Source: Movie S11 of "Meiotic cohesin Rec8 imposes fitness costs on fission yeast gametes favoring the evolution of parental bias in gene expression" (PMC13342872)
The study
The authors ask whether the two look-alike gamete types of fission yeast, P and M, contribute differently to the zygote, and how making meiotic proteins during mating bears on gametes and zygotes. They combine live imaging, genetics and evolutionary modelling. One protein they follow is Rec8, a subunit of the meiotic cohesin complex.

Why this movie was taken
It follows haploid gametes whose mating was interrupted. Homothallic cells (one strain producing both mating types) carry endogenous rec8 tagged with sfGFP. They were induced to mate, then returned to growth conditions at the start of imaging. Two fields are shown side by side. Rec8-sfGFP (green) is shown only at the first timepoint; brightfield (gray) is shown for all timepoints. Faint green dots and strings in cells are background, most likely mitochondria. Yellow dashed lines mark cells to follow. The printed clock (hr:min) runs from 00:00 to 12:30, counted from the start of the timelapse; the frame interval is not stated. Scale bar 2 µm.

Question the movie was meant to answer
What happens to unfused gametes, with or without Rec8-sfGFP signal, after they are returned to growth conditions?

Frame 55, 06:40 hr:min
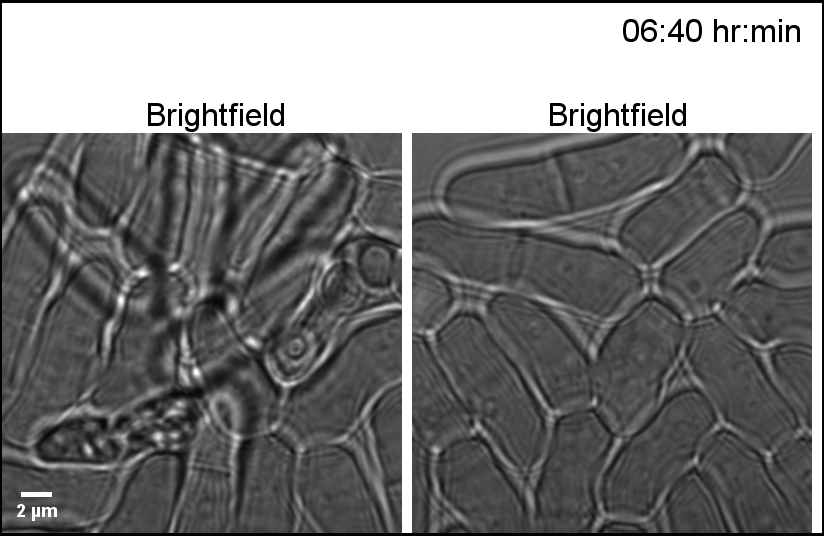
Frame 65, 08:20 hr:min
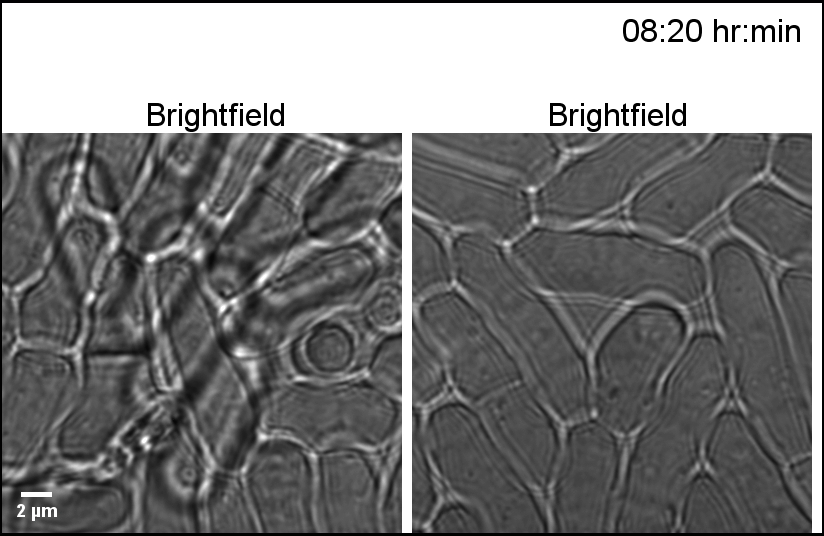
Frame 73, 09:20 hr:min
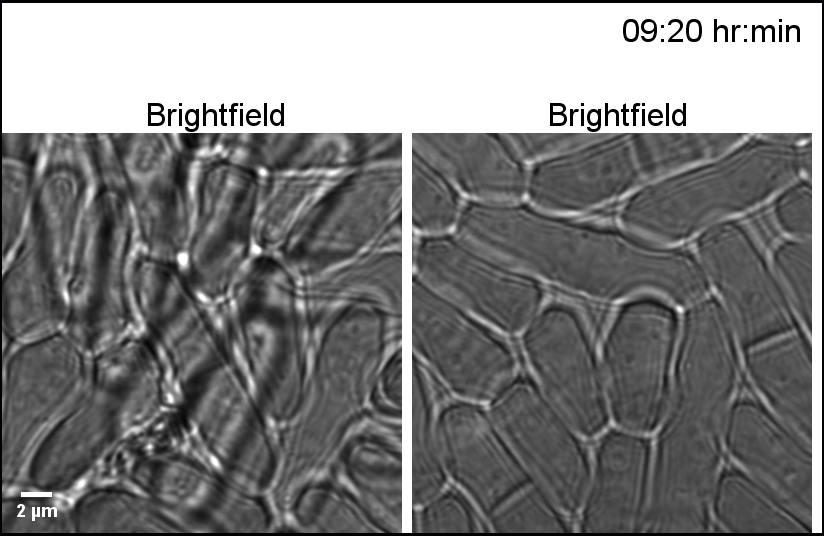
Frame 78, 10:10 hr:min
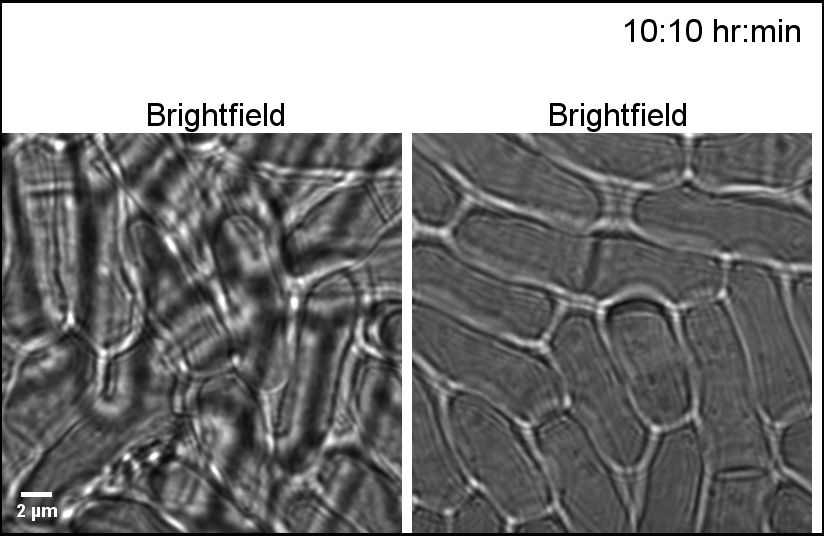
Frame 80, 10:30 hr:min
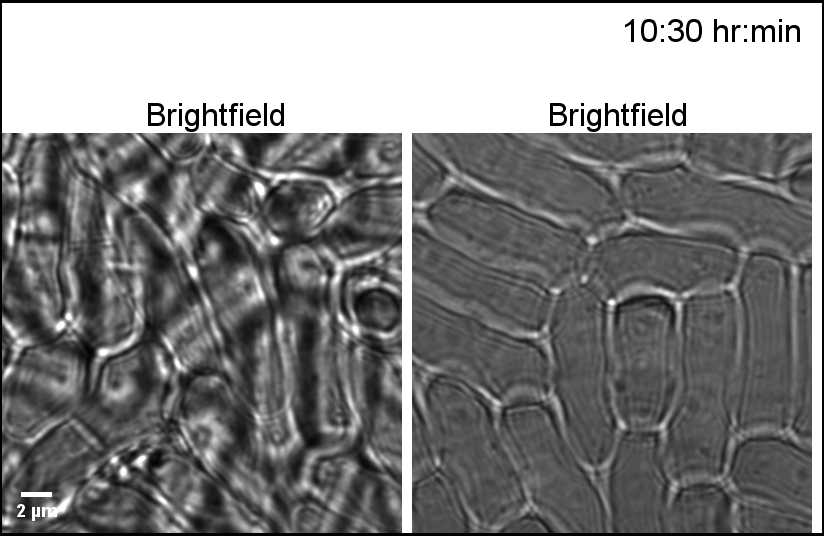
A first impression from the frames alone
A Rec8-positive unfused gamete completes one division, then its daughter stalls for 6.5 h while its neighbours cycle. Seen: the gamete regrows and septates by 05:50. The daughter outlined from 06:00 onward stays smooth and intact but never septates, and measures about 8-10 µm throughout. Rods on both sides of it septate and separate, and a slender neighbour without nuclear Rec8 at 00:00 goes from septum to septum in about 3.5 h. Known: ectopic Rec8 in mitotic cells is reported to disturb chromosome segregation. Inference: meiotic proteins made before fusion may carry a delayed cost, exposed by the first mitosis rather than by regrowth. Alternatives are tilt hiding growth, compression, or damage unrelated to Rec8.

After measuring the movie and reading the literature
Meiotic-protein-making yeast cell divides once, then daughter stalls
One yeast mating cell that had already made a meiotic chromosome protein but failed to mate regrew and divided once, after which one of its two daughters did not divide again for 6.5 hours while cells beside it did; the source paper says this movie shows exactly that, and counts how often it happens.

What cannot be tested comes first: the movie has no chromatin marker, no Rec8 signal after time zero and no rec8-deleted control, so it shows an outcome in one cell, not a cause.

Fission yeast gametes can make the meiotic cohesin Rec8 before fusing. The question is what happens when fusion fails and food returns. In the right field of Movie S11 the one outlined gamete has a bright nuclear Rec8-sfGFP spot. It regrows and lays a septum at 05:40-05:50. One of its two daughters then shows no septum in any frame to 12:30. The sister could not be followed reliably after about 08:00.

Is the daughter static? The authors' outlines give 8.3 um at 06:00, 9.8 at 06:20 and 10.6 at 11:10, so they grow, mostly in the first 20 minutes. My wall-to-wall profiles on frames without outlines give about 10.1 um at 06:10 and 9.2 um at 11:20, with no net growth. The two disagree in sign, so the safe statement is no division and no sustained growth. Shortening after 11:40 coincides with defocus. Over the same period an adjacent rod septates at 09:50 and the cell above that septum at 11:30, so conditions allowed division. Repeated frames are annotation holds.

The observation is real, and the interpretation is the paper's own. The legend says of this cell that 'one of its daughter cells arrests growth'. The text reports arrest or lysis in 6.7 +/- 1.3% of Rec8-positive versus 0.3 +/- 0.1% of Rec8-negative gametes (Fig. 3B, C), scored over up to two divisions. Mated P-gametes lose viability in a rec8-dependent way and show more loss of heterozygosity, and viability falls with rec8 dose (Fig. S7E).

The same rate speaks against any broad claim: about 93% of Rec8-positive gametes do not arrest or lyse in the scored window, and two un-outlined Rec8-positive cells here appear to regrow, their later fate untraced. The left outlined gamete fails differently, septating at 06:20 and lysing at 06:30. Both outlined cells were chosen by the authors.

Compression, starvation damage or other co-induced meiotic proteins remain possible for this single daughter. Harm from Rec8 in mitotic cells was already noted for mmi1 mutants (PMC5807050).

Verdict: a correct reading of the movie, already contained in the source paper; nothing new remains.

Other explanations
1. Tilt or overgrowth hides growth or a septum. For: layering and defocus after about 11:40, and the two length measures disagree by about 17 percentage points. Against: the cell stays in view with sharp walls from 06:10 to 11:30 and adjacent septa are seen in the same plane. No z-stack exists to test it. About 0.05. 
2. Compression in the crowded patch. For: it is wedged between rods and narrows (outline width 89 to 82 px by 11:10). Against: adjacent cells septate, and Rec8-negative cells rarely arrest in the paper. Not tested directly. About 0.1. 
3. Starvation or handling damage, or other meiotic proteins induced with Rec8. For: Rec8 signal marks gametes far into mating. Against: the population viability loss depends on rec8 (Fig. 3D, S6E). Cannot be excluded for one cell. About 0.1. 
4. The outline switches cells. Against: continuous at 10 min spacing. Under 0.03.

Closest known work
Nearest: PMC13342872 (source, opened): same cell, same observation, same interpretation, with population counts and genetics; nothing of this finding is left as new. PMC5807050 (opened): states that ectopic rec8 in mmi1-deleted mitotic cells causes abnormal chromosome segregation, citing Folco et al. 2017 (not found in the open collection; not opened). Same: Rec8 harms mitosis. Differs: vegetative mutants, not natural expression in unfused gametes. PMC7815208 (search abstract only, a check, not opened): lysis from aberrant fusion attempts after fertilization; different cause and cell type.

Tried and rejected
Frozen frames as the source of stasis (rejected). Outline jumping to another cell (rejected). Hidden septum (none seen; neighbouring septa are detected by the same inspection). Sister's fate (ambiguous after about 08:00, dropped). Other Rec8-positive cells as a count (two seen regrowing, divisions not traceable). Automatic wall detection in frames 64 and 93 (mark off the pole, not used). Movie S10 as control (no return to growth). An earlier 'attributable fraction' calculation was dropped because it assumes causation.

